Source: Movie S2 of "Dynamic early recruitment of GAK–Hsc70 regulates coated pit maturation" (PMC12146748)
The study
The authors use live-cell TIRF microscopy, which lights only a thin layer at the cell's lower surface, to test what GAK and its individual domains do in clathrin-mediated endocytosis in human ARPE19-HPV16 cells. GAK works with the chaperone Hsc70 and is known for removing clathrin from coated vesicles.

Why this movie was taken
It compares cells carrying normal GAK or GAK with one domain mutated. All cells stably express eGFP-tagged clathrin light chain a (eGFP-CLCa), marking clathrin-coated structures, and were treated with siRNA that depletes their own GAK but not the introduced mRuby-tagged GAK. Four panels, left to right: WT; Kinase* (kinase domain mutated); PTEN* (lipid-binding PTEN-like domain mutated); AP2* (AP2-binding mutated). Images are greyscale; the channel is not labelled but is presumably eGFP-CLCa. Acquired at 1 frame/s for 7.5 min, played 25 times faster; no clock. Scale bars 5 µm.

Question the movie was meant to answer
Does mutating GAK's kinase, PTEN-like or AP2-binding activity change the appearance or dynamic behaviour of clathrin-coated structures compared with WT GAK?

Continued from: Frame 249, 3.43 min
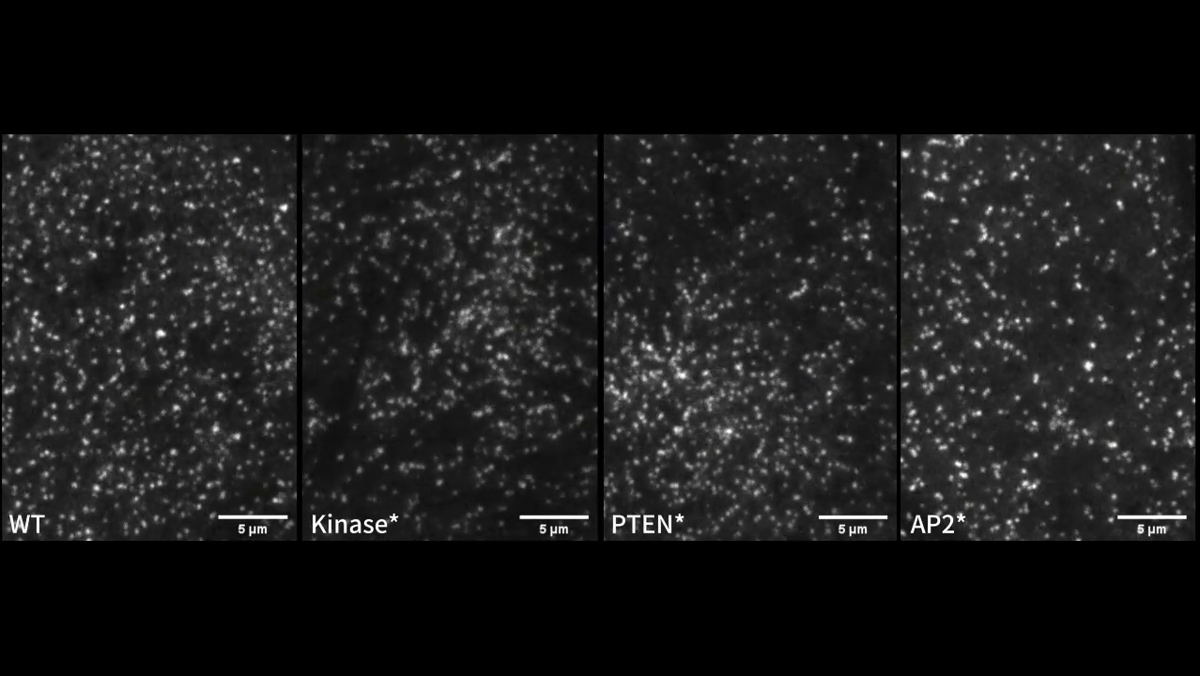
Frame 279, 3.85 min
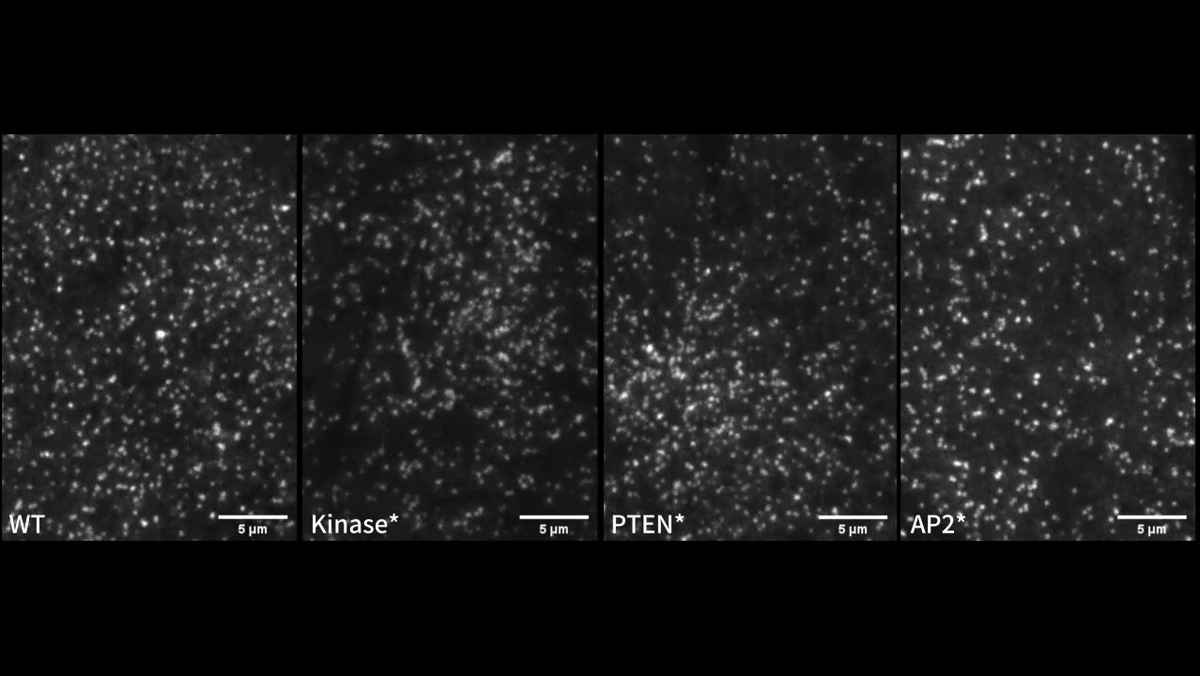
The PTEN* cell is clearing clathrin from the curved chain above its dense patch. The chain stays bright for about 4 s, breaks into separate puncta by roughly 13 s and has largely faded by the end. Piecemeal loss fits adjoining pits finishing or aborting at different times better than one stable lattice, though a fragmenting lattice or a departing endosome remains possible. To the right of the patch, another coat brightens within 4–8 s and stays prominent, so assembly continues alongside loss. The compact mid-patch group has dimmed.

The upper-left core also breaks up: it stays bright until about 13 s, then loosens into a dimmer, diffuse group, after some 80 s at one spot. That is long for a single pit but still ends in clathrin loss. About 3 µm away in the same cluster, a different coat has just brightened and holds to the end, so the cluster stays prominent while its bright member changes.

In the AP2* cell, the coat that had intensified earlier holds for about 17 s and then weakens, so even a very bright AP2* coat can lose clathrin. Another, low at the cell's left, lasts throughout as its neighbours fluctuate. WT also keeps its bright coat, and the Kinase* cell gains an elongated bright group at its upper edge. Overall densities hold.

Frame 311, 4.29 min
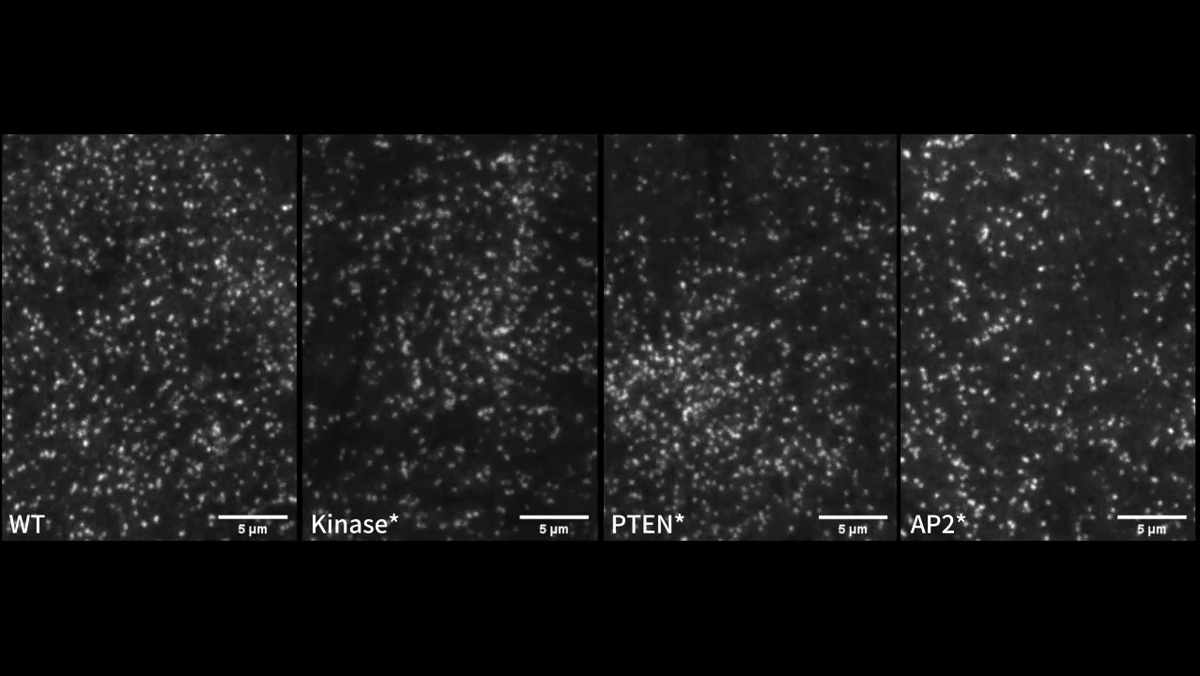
The PTEN* cell is now clearing the coat that brightened in the upper-left cluster during the last interval. It dims within about 5 s and no longer stands out by roughly 15 s, so it held its clathrin for only some 30 s, compared with about 80 s for the core that broke up near it. One small area of PTEN* membrane can therefore host coats that end after very different times, and neither was permanently stalled. Each bright spot could still hide several successive pits. The prominent coat to the right of the patch also fades within about 9 s.

Assembly continues in the same membrane. Near the middle of the patch, a hook-shaped row of coats becomes distinct by about 13–17 s, then its far arm breaks up while a compact bright end remains. Adjoining pits finishing at different times would probably give this sequence, though a shrinking flat lattice is also possible.

The WT cell likewise loses its long-held bright coat by the end, so late clathrin loss from a bright site occurs with normal GAK too. Kinase* keeps a dimmer version of its upper-edge group, and the sparse AP2* membrane retains a bright pair near its upper edge. Overall densities hold.

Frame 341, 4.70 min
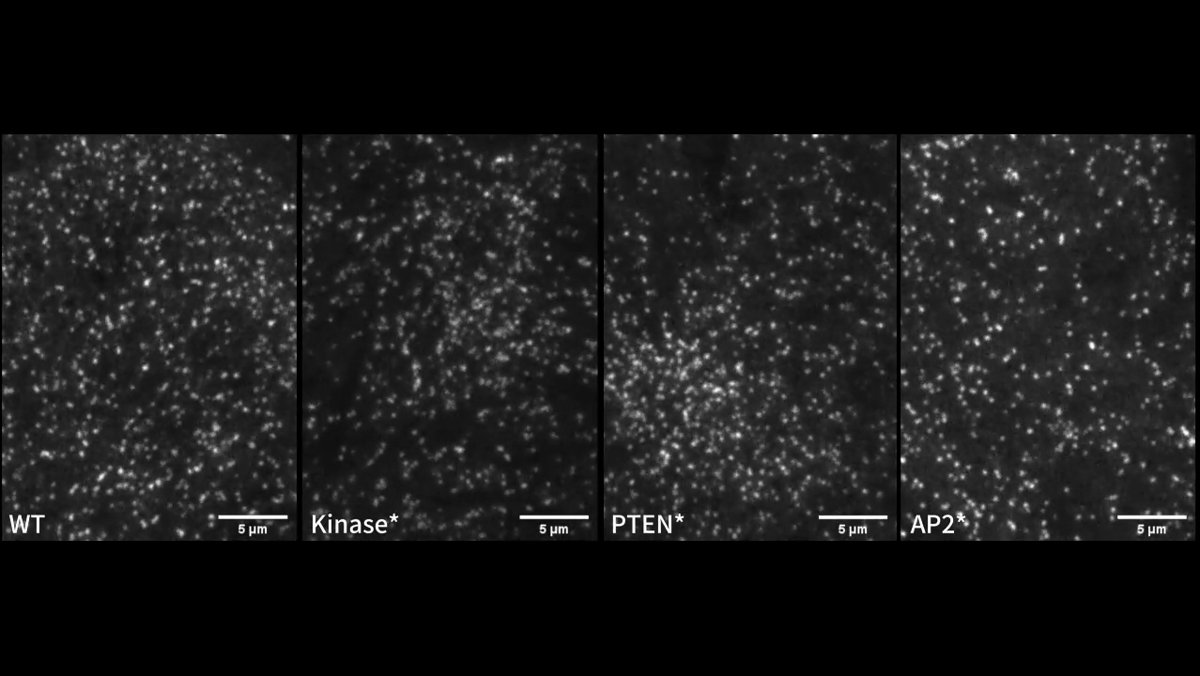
The AP2* cell is dismantling a group of coats while building others, which is its clearest turnover so far. A diagonal row of crowded puncta stays bright for about 8 s, dims over the next 8 s or so, and leaves only a few separate coats, one of them bright at the end. Members of the row fade close together in time, so neighbouring pits that started together may have finished or aborted together, though a fragmenting flat lattice could look the same.

Elsewhere in this cell, a modest coat near the top becomes a bright, elongated one by about 17 s, and another near the middle brightens during the second half, probably by adding triskelia or by a new pit forming alongside. The large elongated coat at the upper left, in contrast, lasts throughout and weakens only slightly.

In the PTEN* cell, the hooked row loses its distinct outline within the patch. Kinase* and WT keep their overall patterns, and densities hold in all four cells.

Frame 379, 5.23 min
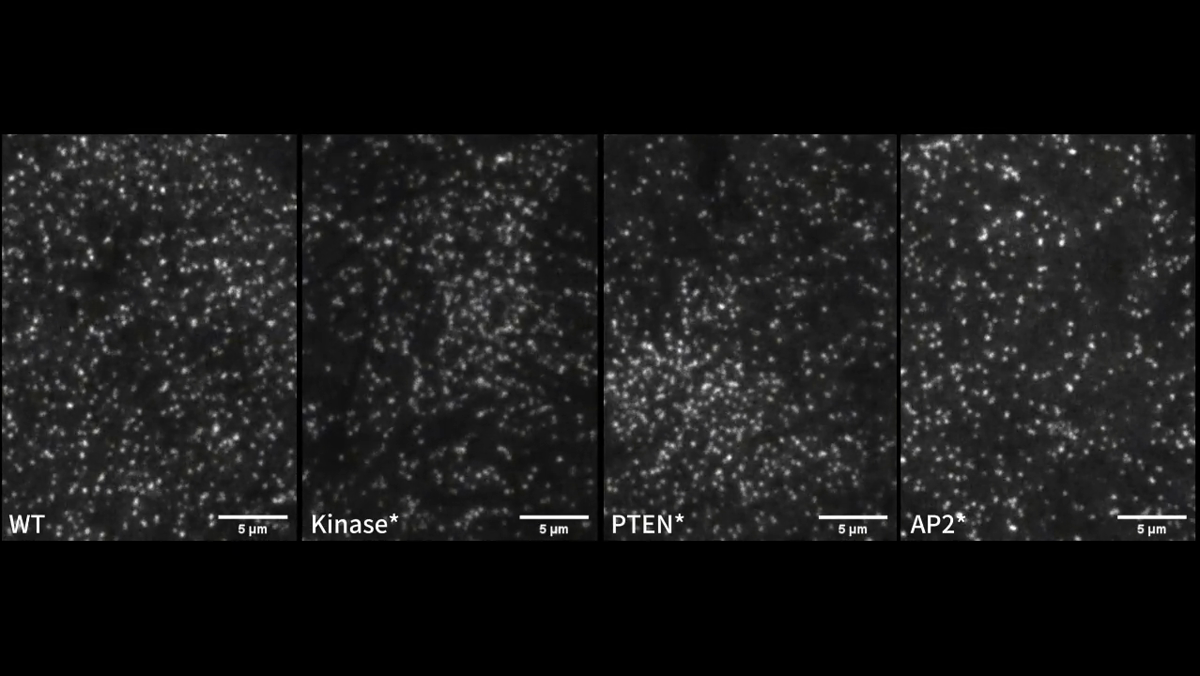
The AP2* cell is separating its coats by fate: some shed clathrin, some gain it and some hold, all within about 10 µm and 32 s. A bright coat near the left of its upper membrane weakens from about 15 s and is almost lost by the end. A nearby elongated coat dims and splits in two over about 16 s, but a compact coat is bright again at the same place by about 25 s, either a regrown lattice or a new pit beside the old one. Between them and the cell's middle, a modest coat brightens over the same period until it matches the elongated coat beside it, which barely changes. Another already bright coat intensifies, probably as triskelia keep joining its lattice. This AP2* cell can therefore grow and lose coats without synchrony, though some bright ones turn over slowly.

A hazy clathrin cluster appears at its right by about 16 s and is fading by the end. Its blur suggests a clathrin-bearing endosome or carrier dipping toward the membrane, although several pits forming together could look similar.

In the PTEN* cell, the dense patch persists. WT and Kinase* keep their patterns, and Kinase*'s upper-edge group dims late.

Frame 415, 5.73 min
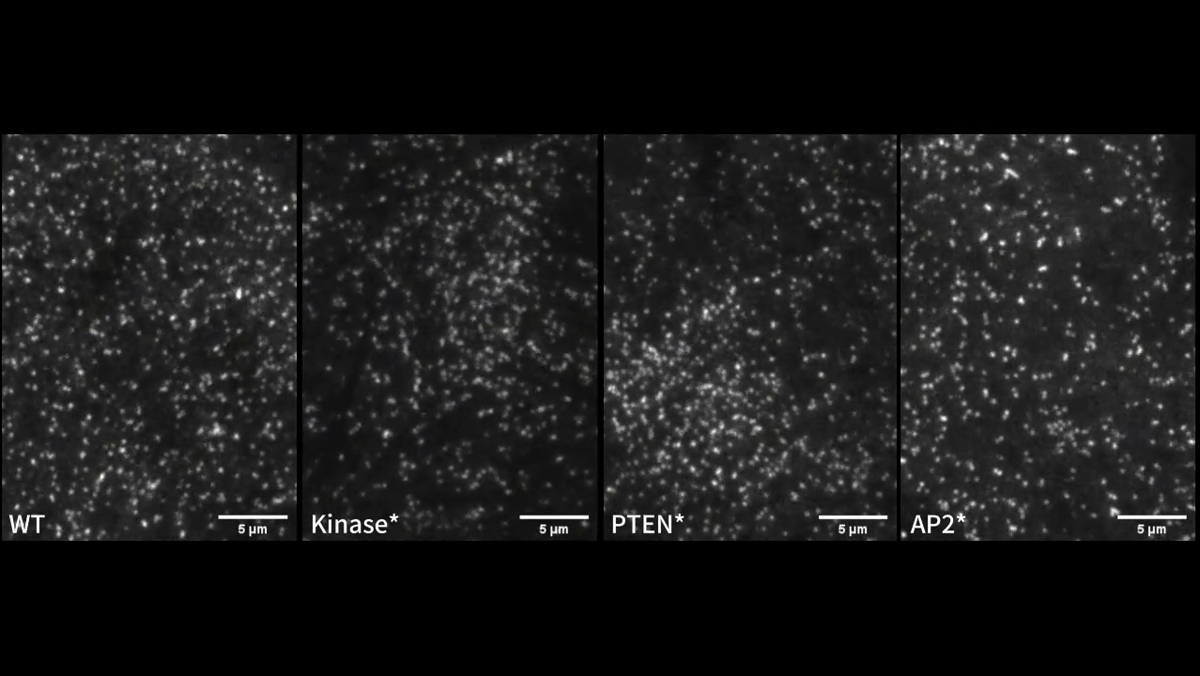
The PTEN* cell is still loading clathrin onto some coats and removing it from others within seconds, so its dense patch persists while individual sites change. In mid-patch, one coat brightens over about 10 s, peaks by 15 s and then dims to a modest spot. An elongated coat close by stays prominent for about 20 s before weakening. To the right of the patch, a row of coats loses its far end while a short line of puncta remains. That piecemeal loss again fits neighbouring pits finishing or aborting separately, though shrinkage of an extended lattice is not excluded.

The AP2* cell largely loses the brightest coat in its upper membrane, while an elongated group nearer the top strengthens by about 10 s and persists. Lower right, a cluster of discrete puncta lasts throughout, more like neighbouring pits than one large lattice.

WT membrane also holds a bright coat from about 15 s onward, so such coats remain common to normal and mutant GAK. Overall densities hold in all four cells.

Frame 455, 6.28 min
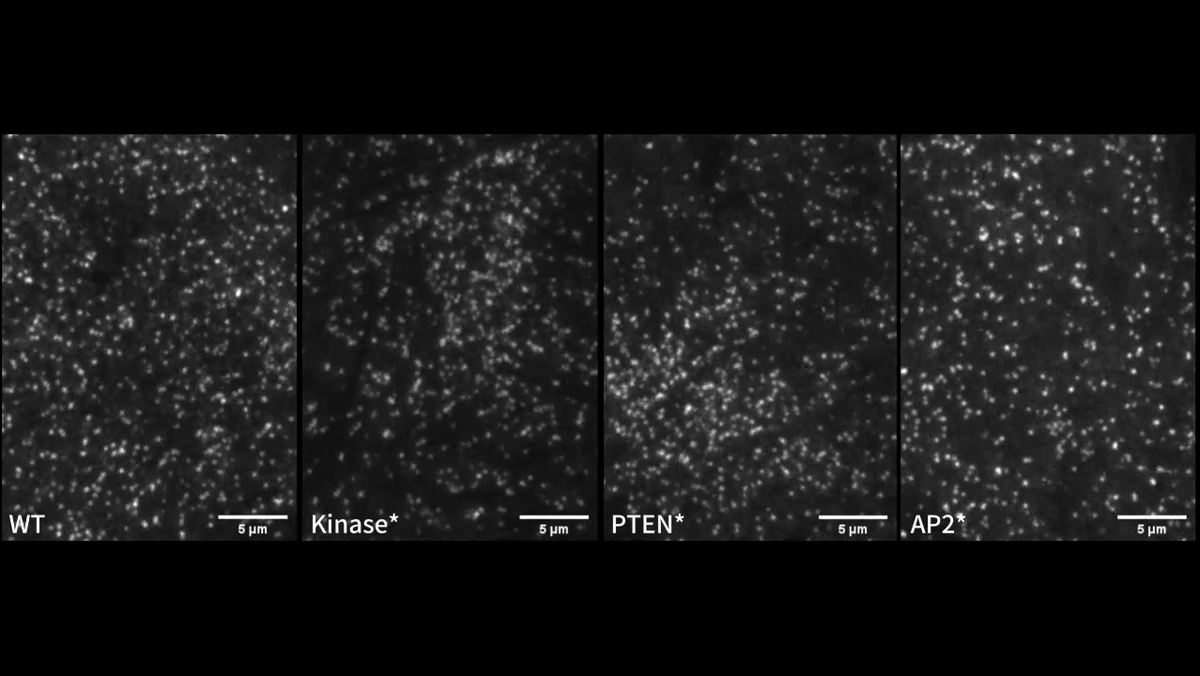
The PTEN* cell shows its coats ending at different times and by different courses. Low in the dense patch, one bright, slightly elongated coat holds for about 31 s, then loses roughly a third of its brightness in the last 3 s, leaving a dimmer elongated streak. The streak shows that not all of its clathrin has gone at once, so this may be two neighbouring pits, one of which was uncoated or left the illuminated layer, or a lattice shedding part of its coat. Another bright coat lower in the patch fades by about 20 s, while one to the left of mid-patch brightens by about 17 s and stays prominent. The PTEN* mutation therefore does not prevent clathrin loss at individual sites.

In the AP2* cell, the elongated group near the top shrinks and dims, so it was not a fixed lattice, while a compact cluster of bright coats forms just below it. WT keeps its bright coat throughout, now for about 50 s. Kinase* retains its crowded region, and overall densities hold in all four cells.

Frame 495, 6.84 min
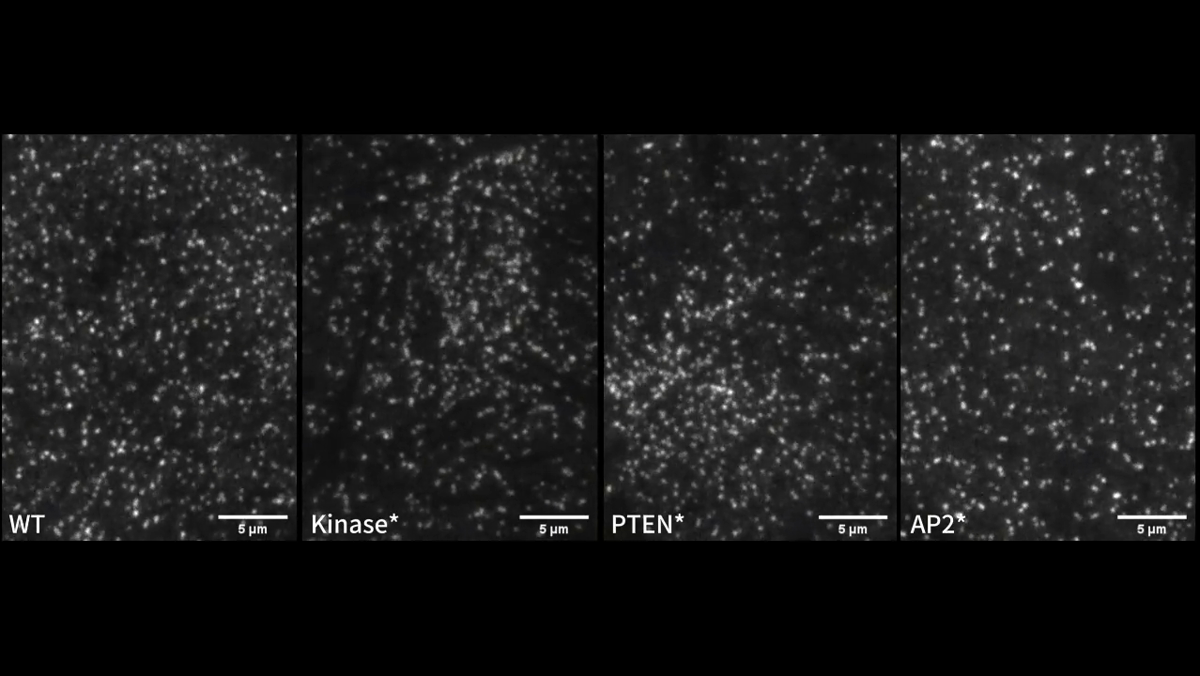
The PTEN* cell is moving its clathrin peak from one coat to another within a few micrometres. The coat that had brightened left of mid-patch dims by about 11 s. At the patch's upper edge, an elongated coat is prominent from about 6 to 17 s and then fades. Near mid-patch, neighbouring puncta brighten from about 23 s into a short arc that is strongest at the end, probably as close pits load together, though a growing flat lattice could look the same. To the right, an evenly spaced line of puncta holds throughout, so an underlying constraint on assembly sites remains plausible.

WT GAK gives a similar sequence: the long-held bright coat lasts until about 28 s, roughly 75 s in all, then no longer stands out at the end. The Kinase* cell rebuilds its upper-edge group into a row from about 11 s, suggesting reuse of that site. The AP2* membrane stays sparse, and the compact cluster in its upper part loosens while a coat to its right becomes prominent. Overall densities hold in all four cells.

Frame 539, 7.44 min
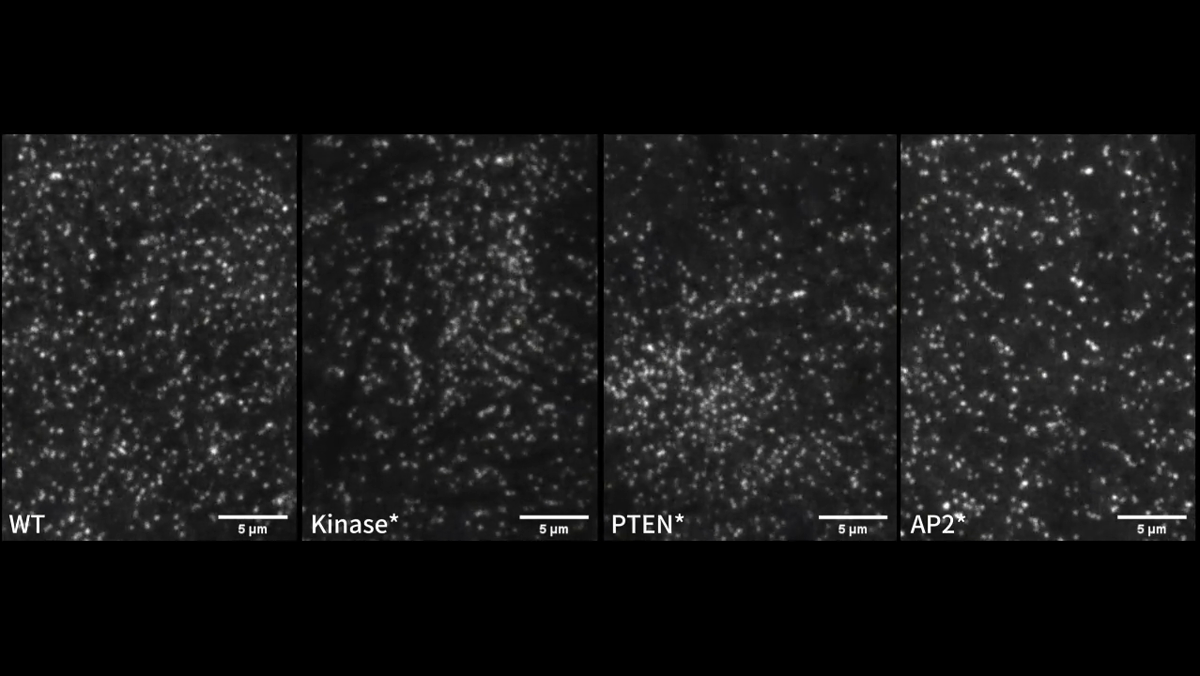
The PTEN* cell ends the movie still exchanging clathrin site by site. Its mid-patch arc loses its outline within about 12 s, breaking into separate puncta as expected of neighbouring pits rather than one stable lattice. Above and to the right, modest puncta brighten from about 20 s into a short, bright, elongated coat, while one at the patch's upper left brightens within about 5 s and stays prominent. The row to the right of the patch has now mostly broken up, so whatever aligned it did not keep every site occupied.

WT gains a bright pair near its upper edge late on, and Kinase* condenses its upper-edge row into a compact group. AP2* holds a newly prominent coat near the top from about 12 s.

Across 7.5 min, no mutant stops coat turnover. The AP2* cell's sparser, often brighter coats are the most consistent difference, perhaps from fewer initiations or larger coats, but one cell per condition and no lifetime measurements leave this untested.

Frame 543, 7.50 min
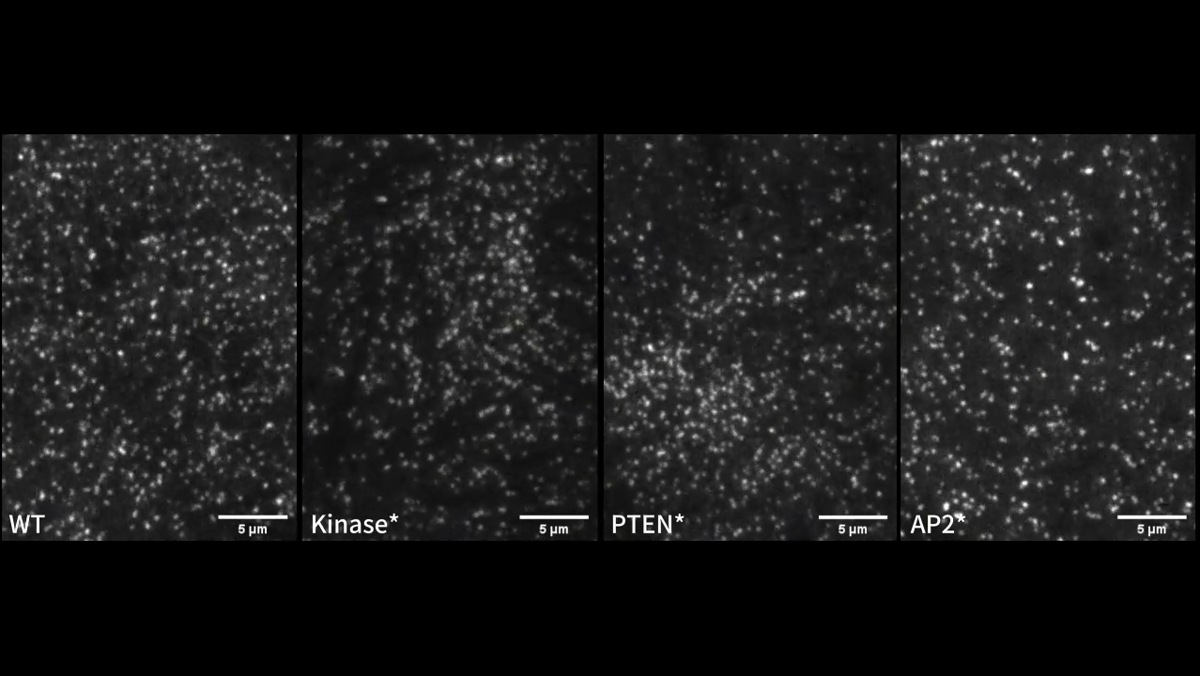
All four cells keep exchanging clathrin at their usual pace in these last 4 s: some coats fade and others brighten while the overall pattern barely changes. In the WT cell, the bright pair near the upper edge weakens as one member loses over a third of its brightness and its partner holds, so this is local clathrin loss and not a shift in focus. It could be a vesicle leaving the illuminated layer, GAK- and Hsc70-driven uncoating, or an aborting pit, and clathrin alone cannot separate these.

Lower in the WT cell, a hazy clathrin cluster loses its compact bright centre within 1–2 s. The centre had already come and gone several times in the preceding seconds, so this is probably not a coat ending. Clathrin moving within an endosome close to the membrane would fit, as would overlapping pits.

PTEN* keeps its elongated coat beside the patch, AP2* keeps its bright coat near the top, and Kinase* keeps its upper-edge group, slightly dimmer. Four seconds is too short to call any of these stalled.

